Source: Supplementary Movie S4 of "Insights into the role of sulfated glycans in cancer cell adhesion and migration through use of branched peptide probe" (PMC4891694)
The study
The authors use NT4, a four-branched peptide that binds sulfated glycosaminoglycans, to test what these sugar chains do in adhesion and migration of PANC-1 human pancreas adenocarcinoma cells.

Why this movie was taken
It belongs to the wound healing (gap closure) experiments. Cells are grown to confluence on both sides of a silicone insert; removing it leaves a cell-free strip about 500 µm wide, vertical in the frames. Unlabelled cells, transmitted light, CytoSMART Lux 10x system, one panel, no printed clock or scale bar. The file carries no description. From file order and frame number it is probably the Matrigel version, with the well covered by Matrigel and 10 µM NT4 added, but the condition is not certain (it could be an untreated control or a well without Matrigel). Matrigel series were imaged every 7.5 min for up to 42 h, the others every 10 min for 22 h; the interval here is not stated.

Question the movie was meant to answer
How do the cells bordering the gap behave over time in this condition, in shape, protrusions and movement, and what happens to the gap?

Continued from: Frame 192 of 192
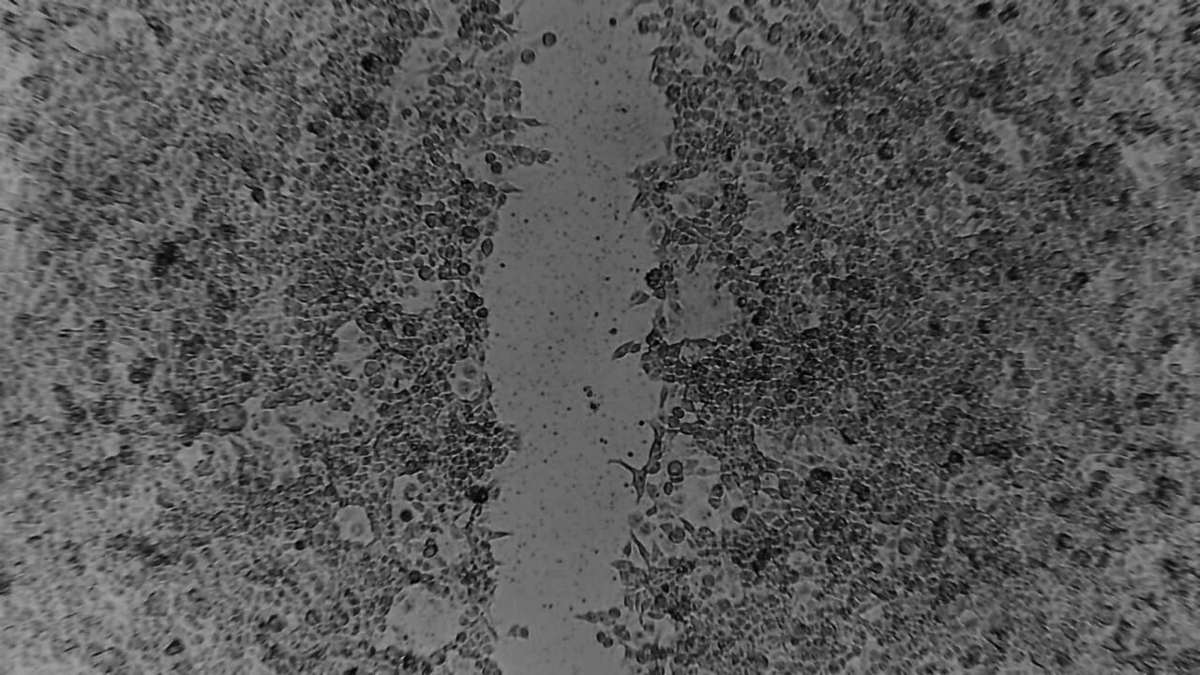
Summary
PANC-1 border cells freed by insert removal should polarise, extend actin-rich fronts, grip through integrins and sulfated-glycan-bearing proteoglycans, and move into the gap. Here they protruded repeatedly but advanced little. If no frames were skipped, 192 frames span 24 h at 7.5 min or 32 h at 10 min.

Through frame 4 the borders did not measurably move. By frame 22 single cells left both borders; the left one met its follower and was drawn back by frame 41, while the right one was joined by a border cell that let go of its sheet. Meanwhile, by frame 45, dark clusters had partly given way to a more even cobblestone. A second upper-left cell escaped between frames 81 and 88, then rounded and stayed at that site to the end. From frame 119 to 192 border cells alternated between points, branches and rounding, while several cells divided.

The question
Partly answered. Border cells change from compact to a mixture of pointed, spindle, branched and rounded forms. Escapes are brief and stall or reverse, without broad lamellipodial fronts or visible collective flow. Detached cells often draw a follower, but the pair does not travel. The gap stays open: its mean width falls by about 31%, from roughly 20% at mid-height to nearly 40% at the two ends. About 70% of this loss comes by frame 101, so narrowing slows.

Movie S3, with the same length and field, narrows by a similar 31%. In S1 the gap almost closes, and in S2 it stays open. None of these files states its condition, so they cannot serve as confirmed controls. If S3 were the untreated Matrigel well, NT4 would show little effect on mean gap width here. NT4 slowed PANC-1 gap closure on collagen IV without a significant loss of viability (PMC11750806), but matrix resistance or weak cohesion would look similar in this movie. A length of exactly 24 h at 7.5 min favours Matrigel without proving it.

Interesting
1. The opening behind the right border is probably one very flat cell: paired nucleolus-like spots persist inside it from frame 1, and its area grows about 2.7-fold between frames 22 and 101. A cell can thus spread widely within the sheet while edge cells cannot hold ground. Membrane and nuclear labels would confirm this.

2. The detached cell near the lower left becomes spherical, cleaves at frames 165 to 167 and stays a barely spread pair. Flat cells behind the right border also divide (frames 129 to 136 and 145 to 152) and their daughters respread. Proliferation thus continues with little gap closure. H2B-GFP tracking with a caspase reporter would test it.

3. Small specks become several times more numerous in the gap, and also increase in S3, so they are not specific to this well. They could be fragments, vesicles or matrix aggregates; contrast may contribute. Cell-free wells, annexin V and labelled NT4 would distinguish these.

